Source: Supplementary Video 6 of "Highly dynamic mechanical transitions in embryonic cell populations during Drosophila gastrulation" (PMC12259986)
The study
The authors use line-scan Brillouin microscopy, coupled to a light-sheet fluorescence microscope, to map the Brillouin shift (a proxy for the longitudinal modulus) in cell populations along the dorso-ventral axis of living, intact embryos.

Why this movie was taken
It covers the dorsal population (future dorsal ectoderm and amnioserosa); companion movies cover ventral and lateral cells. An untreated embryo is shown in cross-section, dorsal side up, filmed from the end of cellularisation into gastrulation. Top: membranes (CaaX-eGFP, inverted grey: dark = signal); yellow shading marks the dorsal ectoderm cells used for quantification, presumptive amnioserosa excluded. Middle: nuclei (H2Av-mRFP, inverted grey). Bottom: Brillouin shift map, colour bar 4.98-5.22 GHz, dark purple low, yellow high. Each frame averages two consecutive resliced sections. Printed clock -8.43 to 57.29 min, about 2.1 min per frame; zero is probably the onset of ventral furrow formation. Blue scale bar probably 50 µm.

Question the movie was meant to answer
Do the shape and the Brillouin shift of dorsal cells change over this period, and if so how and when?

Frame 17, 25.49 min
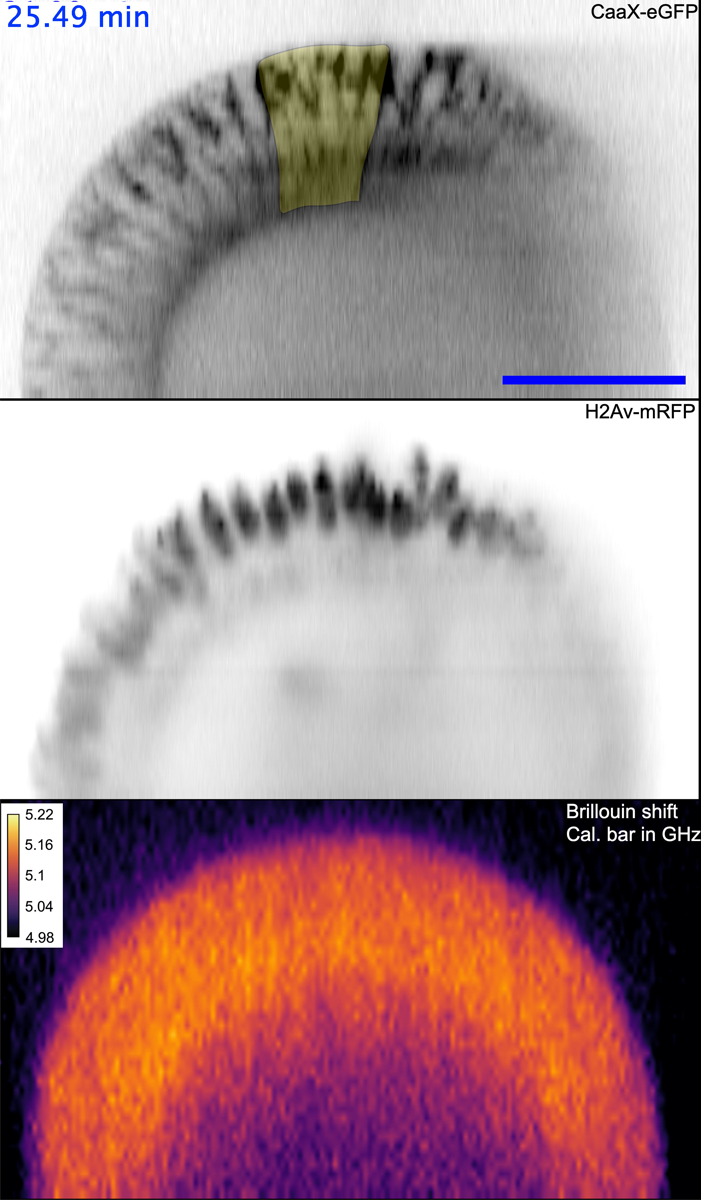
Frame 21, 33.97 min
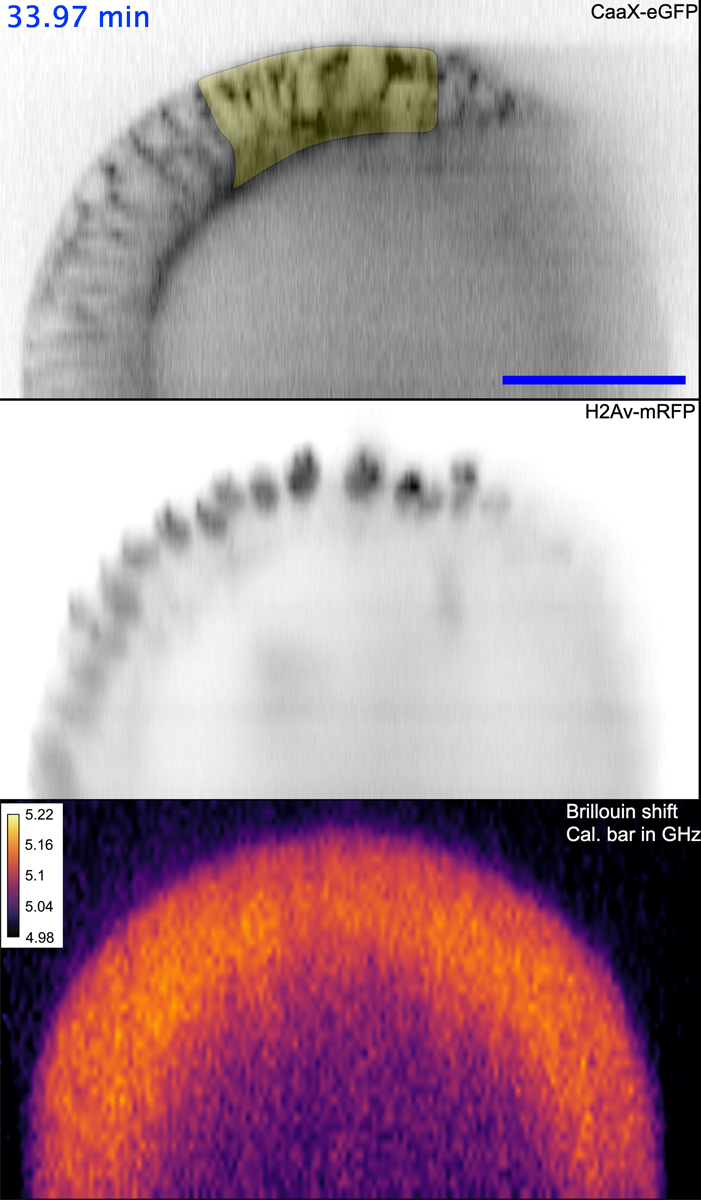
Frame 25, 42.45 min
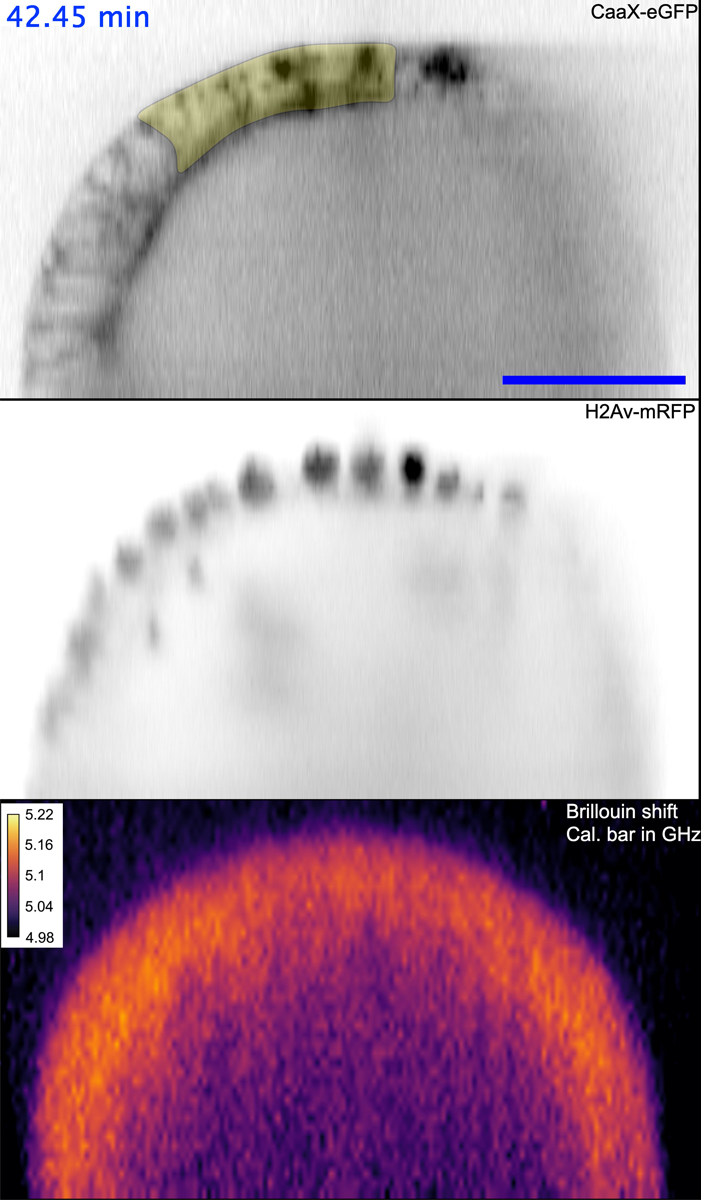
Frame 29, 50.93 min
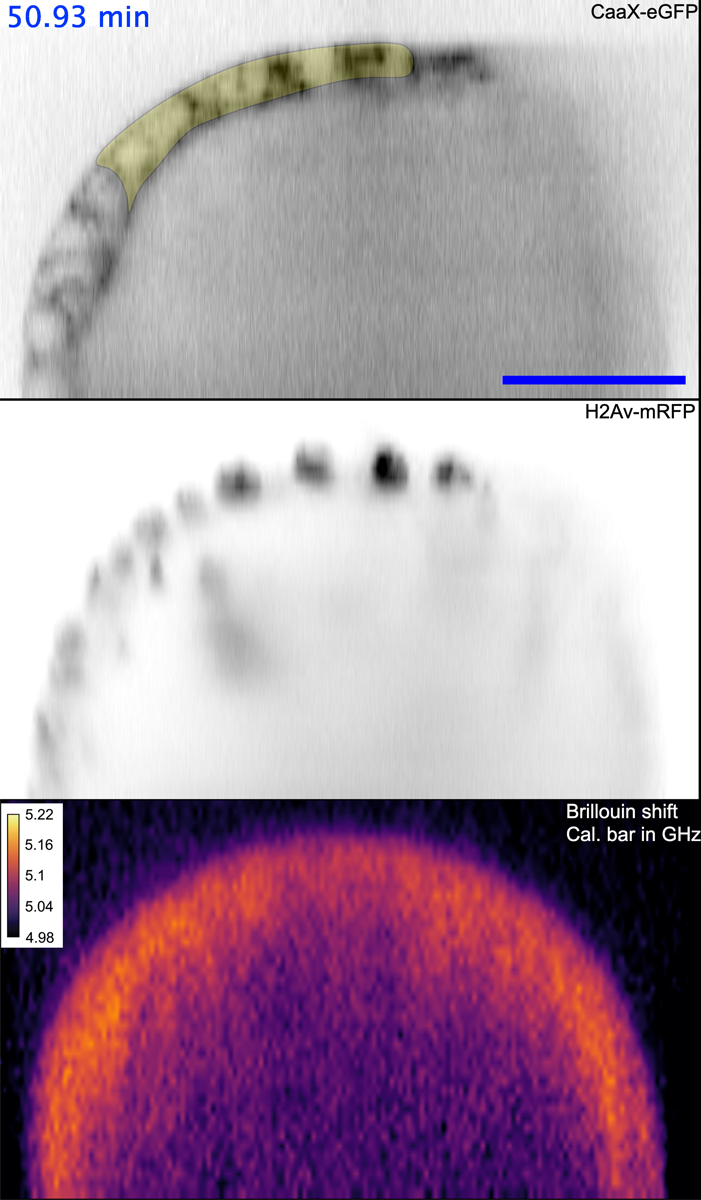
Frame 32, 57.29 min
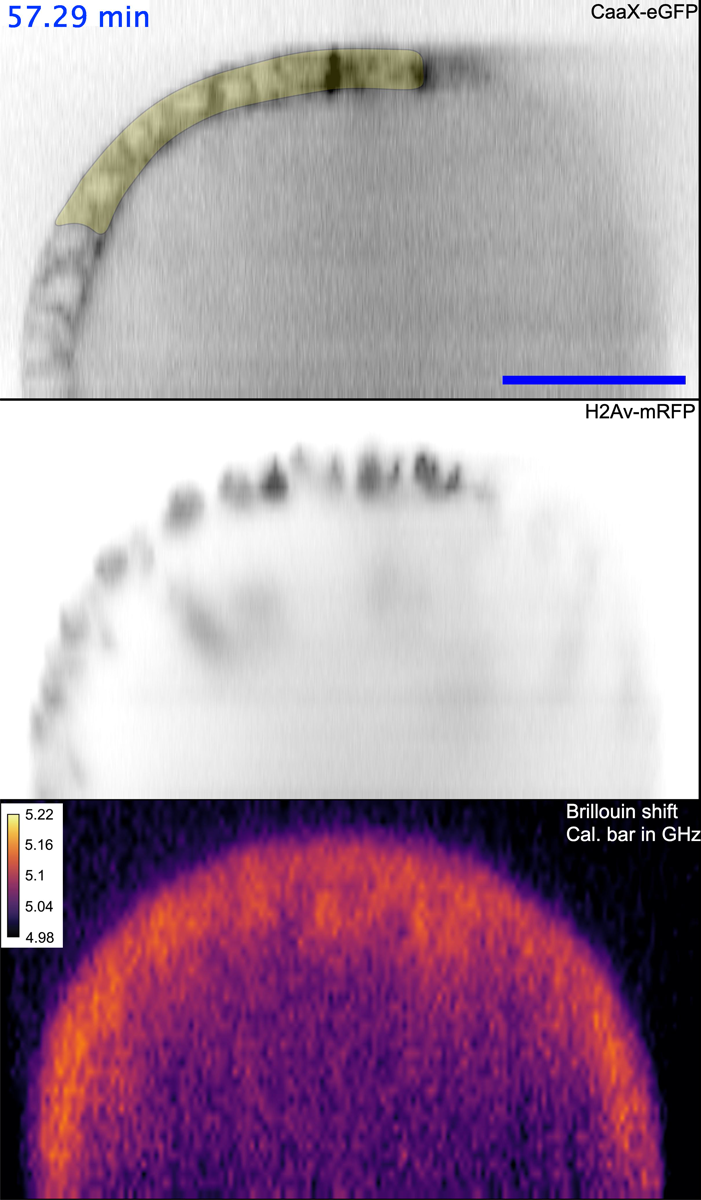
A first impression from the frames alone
A step between thin and tall cells travels ventrally and may recruit cells rather than ride with a fixed boundary. Seen: thin dorsal cells join taller lateral cells over a short distance, leaving a notch in the basal contour. This step shifts ventrally over time, and the outline's flank edge at times advances faster than nearby tissue (about 10 µm against less than 2 µm between 53 and 55 min, from the notes). Inference: flattening may spread cell by cell down the flank, so cells first counted as lateral change shape later. If the outline follows the step rather than cell identity, the dorsal Brillouin average would mix early- and late-flattening cells. The alternative is a fixed fate boundary carried ventrally, with outline error producing the jumps.

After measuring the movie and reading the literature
Outline jump mostly reflects redrawing, not recruited cells
In a gastrulating fly embryo the junction between thin dorsal cells and taller flank cells moves down the side; the sudden outline jump that hinted at newly recruited cells is best explained by hand redrawing, but whether the junction itself passes from cell to cell is left open, because one embryo shows no net advance past the tissue and a second, later recording does.

After the ventral furrow has formed, the dorsal epithelium of the fly embryo flattens while the flank stays taller for a while. A basal ramp joins the two and moves down the flank. Does it convert lateral cells one by one, as the first reader suspected?

First, what went against a simple answer. In Video 2, a second dorsal recording, tissue has almost stopped by 61-70 min, yet the ramp moves on from 48° to 42°, ahead of cells that end at about 45-48°. This is one low-contrast recording, but it does not fit a ramp merely carried by tissue. The decisive tests, single cells in 3D and a fate marker, cannot be run here.

In the main movie the result differs. The ramp, about 27 µm wide in frames 24-28, lags the tissue by up to 8°, then catches up in one step from frame 28 to 29. At frames 31 and 32 it is one cell ahead in 0 of 18 ways of defining it. So there is no net recruitment there, but also no steady co-movement. Meanwhile all followed flank positions thin from about 42 to 14-16 µm, lateral ones some 6-8 min after the most dorsal. A ramp in such a graded process can shift without any signal passing between cells; the mechanism is untested.

The first reader's strongest clue was the outline jump between 53 and 55 min. It is real: 12 µm for the outline, about 1.5 µm for tissue. But outline and tissue agree within 1.0° in 11 of 14 transitions. The exceptions are +6.8° (frame 24-25), -6.9° (30-31) and -3.4° (31-32, poorly matched). The first two cancel, as if a hand-drawn edge had dropped about one cell and taken it back. One nucleus complicates this: just outside the edge in frame 24, it is inside by 3.6° in frame 31, so up to half a cell may have been gained. Movement through the section may contribute.

The authors drew masks by hand around six cells per time point; enlarged Fig. 1f seems to use differently drawn outlines at the same times. One extra flank cell changes the decoded mean Brillouin shift by 2-3 MHz against a fall of about 31 MHz, and Fig. 2 follows single cells instead.

The nearest opened paper, Rauzi and colleagues, already describes dorsal stretching, a ventrally moving lateral cohort and a transition spread over 4-5 cells. What remains is a modest open question about late ramp movement, plus a small annotation inconsistency.

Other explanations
1. Ramp passes from cell to cell (first reader). For: Video 2 ramp outruns tissue by roughly 0.5-1 cell between about 57 and 70 min; in the main movie the ramp jumps about 11° from frame 28 to 29 while tissue moves about 2°; lateral thinning is delayed. Against: in the main movie 0 of 18 settings put it one cell ahead by frames 31-32, and in frames 25-28 it falls behind the tissue, the opposite of recruitment; lateral tissue thins before the ramp arrives. About 20%. Such movement could be merely a contour of a graded process, without any signal between cells.

2. Outline follows the step rather than cells. For: edge and mid-ramp coincide within 2° in frames 29-30. Against: the edge lies 3.8-8.5° ventral in 25-28 and 5° ventral in 31-32, while 11 of 14 steps match tissue. About 7%.

3. Cells move through the section plane. For: median image correlation falls to 0.67 and 0.52 in the last two transitions; extra dorsal nuclei appear in frames 31-32. Against: flank nuclei match at -1° from 30 to 31. Possible contributor to the redraw, 25%.

4. Tracker alias. Membrane correlation has a second peak at -8° (0.56 vs 0.54 at 42°); nuclei reject it (-0.01 vs 0.82 at -1°). About 8%.

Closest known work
Nearest: PMC4846315 (Rauzi 2015, opened at passages). Same: lateral cells move ventrally as a cohort, dorsal cells stretch, and the transition is a continuum over 4-5 cells, not sharp. Differs: apical shapes rather than height, and no test of the transition against tissue velocity. Left as new: only the unresolved question whether the height ramp advances relative to cells late in stage 7-8.

PMC12259986 (source, opened): columnar-to-squamous change; no step measured.
PMC4359740 (opened at passages): a true row-by-row flattening wave in fly egg-chamber stretch cells, another tissue.
PMC11001887 (opening only): expansion wave in follicle epithelium.
PMC11081494 (opening only): germband deformed by mesoderm pull.

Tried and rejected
My first reading, that the ramp simply rides with the cells, was withdrawn after checks: it fits only the net movement in the main movie. Steepest-gradient ramp position: too noisy. Membrane-only tracking with 7° windows failed at frames 15-18 (1 of 9 settings). First outline extraction was contaminated by the printed clock, redone. Counting nuclei inside the outline to confirm six cells: not possible, as the unwrapped view ends at 92° and gives 2-6. Frame 31-32 tissue motion near the edge is unreliable (r about 0.3-0.5). Video 2 after frame 42: basal trace unreliable.

